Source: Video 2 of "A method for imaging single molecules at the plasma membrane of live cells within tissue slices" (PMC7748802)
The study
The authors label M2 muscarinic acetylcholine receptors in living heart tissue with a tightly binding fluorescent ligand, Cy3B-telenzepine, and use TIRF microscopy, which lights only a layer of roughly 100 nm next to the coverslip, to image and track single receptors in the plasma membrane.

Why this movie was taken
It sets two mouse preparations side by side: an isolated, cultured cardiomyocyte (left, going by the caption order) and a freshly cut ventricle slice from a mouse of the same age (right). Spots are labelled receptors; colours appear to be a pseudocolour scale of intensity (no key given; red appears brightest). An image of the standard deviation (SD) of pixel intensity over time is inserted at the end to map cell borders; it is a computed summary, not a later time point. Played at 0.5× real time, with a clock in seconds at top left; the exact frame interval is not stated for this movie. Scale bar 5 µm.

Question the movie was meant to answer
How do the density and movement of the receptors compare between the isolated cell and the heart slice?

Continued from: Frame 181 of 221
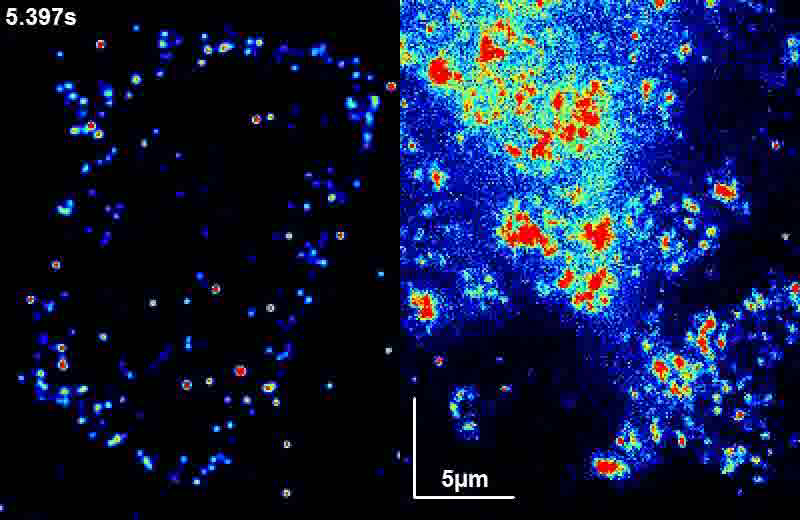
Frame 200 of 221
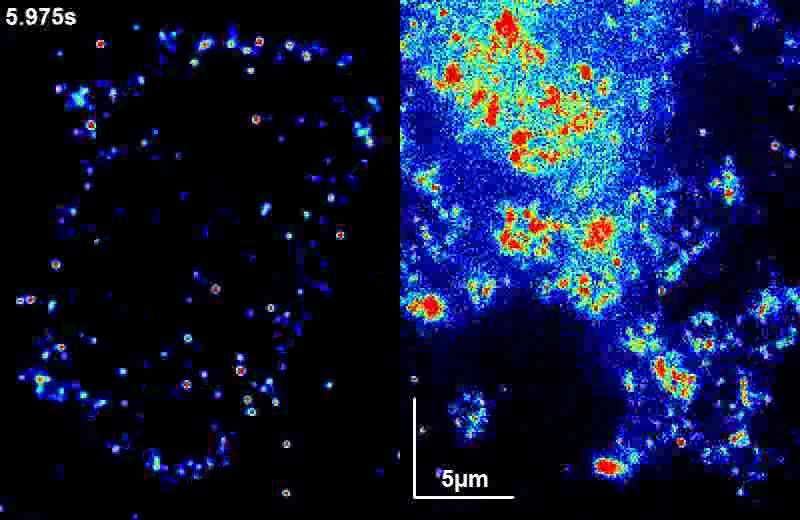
M2 receptors in the slice are now tracing an edge of membrane. Right of the large saturated blob, the patch dims while scattered spots give way to an arc by 5.49 s and an open ring about 3 µm across by 5.59 s. The ring's outer side, facing the dark gap, then persists as a short line until 5.98 s. Spots lined up along this same side near 1.0 and 3.1 s, and a ring appeared here at 3.12 s, so the line is probably a standing structure, either the patch's curved edge or a thin fold or process, while dyes in the centre bleach. Receptors entering at the patch border, as proposed for the isolated cell, could light the edge. In the lower right patch, a loose group tightens into a diagonal row, while the upper right group thins.

In the isolated cardiomyocyte, the rim pattern holds with its spots reshuffling. One bright fixed interior spot vanishes by 5.49 s and returns in place by 5.7 s, so dyes probably blink; some losses I attributed to bleaching may have been reversible.

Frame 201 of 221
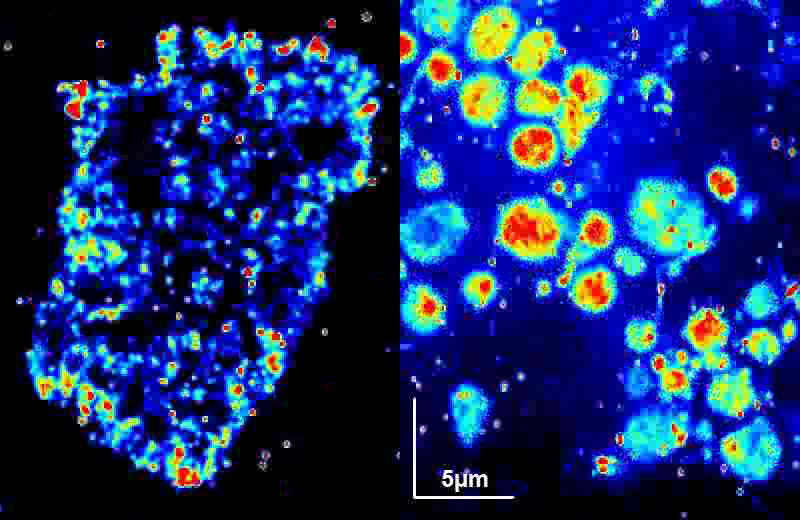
M2 receptors in the slice turn out to have moved within many separate, rounded membrane areas. This frame is the computed SD map, not a later moment: it sums fluctuations over the recording, so steady haze largely drops out, leaving sharp-edged discs about 1–4 µm across. The largest is still far smaller than the isolated cell's footprint, so they are probably not whole spread myocytes. Earlier work on mouse heart slices saw circular footprints where cells come within TIRF reach (PMC3605596). Here they may be cell surfaces, protrusions or blebs from cutting that bulge onto the glass. Thin threads run between some discs, so fine processes such as nerve fibres are possible too. Several earlier groups and rings were therefore receptors redistributing within, or outlining, one disc, not chance gatherings in open membrane. The edges could be real boundaries or simply the limit of TIRF reach.

The large saturated blob fluctuates strongly, supporting mobile receptors, whereas the small bottom one shrinks to two compact points within a faint halo, as mostly inert material should.

The isolated cardiomyocyte shows one broad, continuous footprint, with stronger fluctuation along parts of its rim. Its now-sparse interior also fluctuated, from receptor movement, blinking and bleaching together. SD strength therefore measures neither density nor speed.

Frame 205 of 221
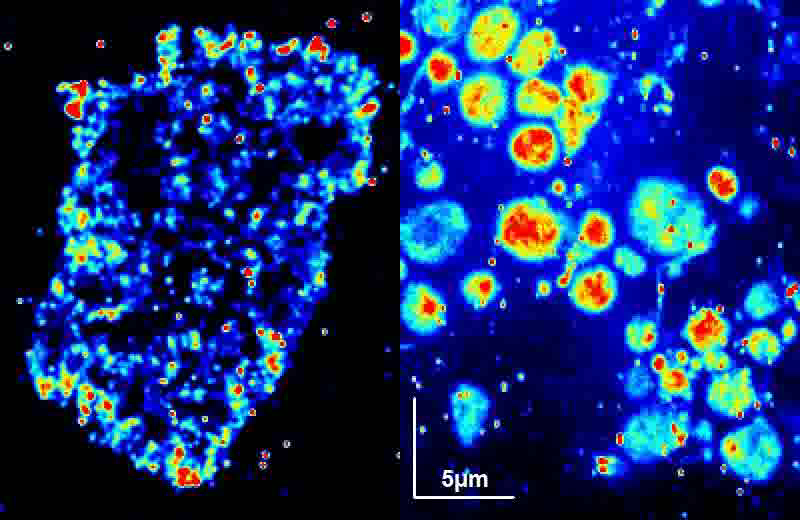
No new receptor behaviour is shown here: this is the same SD map held on screen, and its slightly crisper detail comes from video compression, so the membrane layout is unchanged.

The map does show how unlike movement its signal can be. Compact spots outside the isolated cardiomyocyte score among the strongest, although in the recording they kept their places. They are the ones that landed, blinked or bleached, including the spot that arrived near 4.9 s, whereas neighbours that stayed lit throughout hardly register. Probably they are ligand molecules on the glass. Similar sharp points inside the footprint and between the slice's discs may have the same origin, so they should not be counted as mobile receptors. The broader, granular fluctuation filling the footprint and discs is better evidence of receptors moving through membrane.

In the slice, weak, diffuse fluctuation remains around the upper discs, probably photon noise or receptors in deeper, out-of-focus membrane.

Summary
M2 muscarinic receptors receive acetylcholine at heart cell membranes and signal through Gi/o. Here a bound antagonist marks receptors that are not signalling. At 0 s the isolated cardiomyocyte carried about 300 resolvable spots across its footprint, roughly one per µm². Many rearranged within about 0.2 s through small, undirected steps, as expected of diffusion near 0.1 µm²/s, while its outline held. Some compact spots stayed fixed, probably as stuck ligand or anchored receptors. Groups formed and dispersed throughout, mostly without evidence of stable binding.

The isolated cell's interior was already sparser by 2.4 s, and by 4.6 s labelled receptors lay mainly along its rim. Bleaching beneath the cell with resupply from its edge probably explains this, though some rim groups were bright from the start. In the slice, receptors reshuffled several times faster within persistent patches until the last timed frames near 6 s, without comparable emptying. The closing SD map revealed these patches as rounded membrane areas about 1–4 µm across.

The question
The movie answers the mobility half well for this one pair of fields. Receptors diffuse freely in both, but faster in the slice: the spread of the spot pattern gives about 0.1 µm²/s in the isolated cell and about 0.5–0.8 µm²/s in the slice discs. Earlier tracking from mouse hearts found the same contrast, 0.17 against 0.6 µm²/s, and suggested that adhesion and culture reduce lipid mobility (PMC3605596). These estimates come from pattern spread, not single tracks; small discs, crowding and saturation make the slice value the less certain.

Density is answered only roughly. At the start, well-resolved slice patches show about 0.7–2 spots per µm², against about 1 in the isolated cell, both undercounted where spots overlap. Haze, saturated areas, limited contact, and possible differences in display scaling or labelling prevent a finer comparison. The sparse interior at 4.6 s probably reflects bleaching, not native density. The SD map best shows the different layouts: one broad footprint versus many small discs. It measures neither density nor speed.

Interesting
1. The slice membrane meets the glass as separate, rounded discs, some joined by thin threads (SD map). They could be cell surfaces or protrusions, blebs from cutting, small non-muscle cells, or parts of nerve fibres; the authors read similar tracks in their mouse ventricle video (Video 5) as parasympathetic innervation. I am confident of the discs, unsure of their identity. A membrane dye, cell-type and nerve markers, and confocal stacks would distinguish these; tracking would test whether receptors cross between discs along the threads. If the discs are not muscle, the mobility comparison is partly between cell types.

2. The isolated cell keeps a labelled rim (4.6 s). Its interior fades with a time constant near 2 s but its outer micrometre over about 4 s, and late signal falls off inward over about half a micrometre, as expected if receptors enter at 0.1 µm²/s and bleach. At slice mobility the same lifetime would let receptors travel about 1 µm, enough to refill most small discs, which may be why the slice does not empty. Resupply is quite likely; lifting of the cell's centre or unequal illumination are alternatives. Lower laser power, dark recovery periods and a membrane dye would test this.

3. The slice's small isolated patch dims and refills (faint at 3.3 s, nearly twice as bright by 3.84 s). Receptors may enter from nearby membrane, or the membrane may change height; blinking could contribute. I am unsure which. Simultaneous membrane-dye TIRF and interference reflection imaging would separate them.

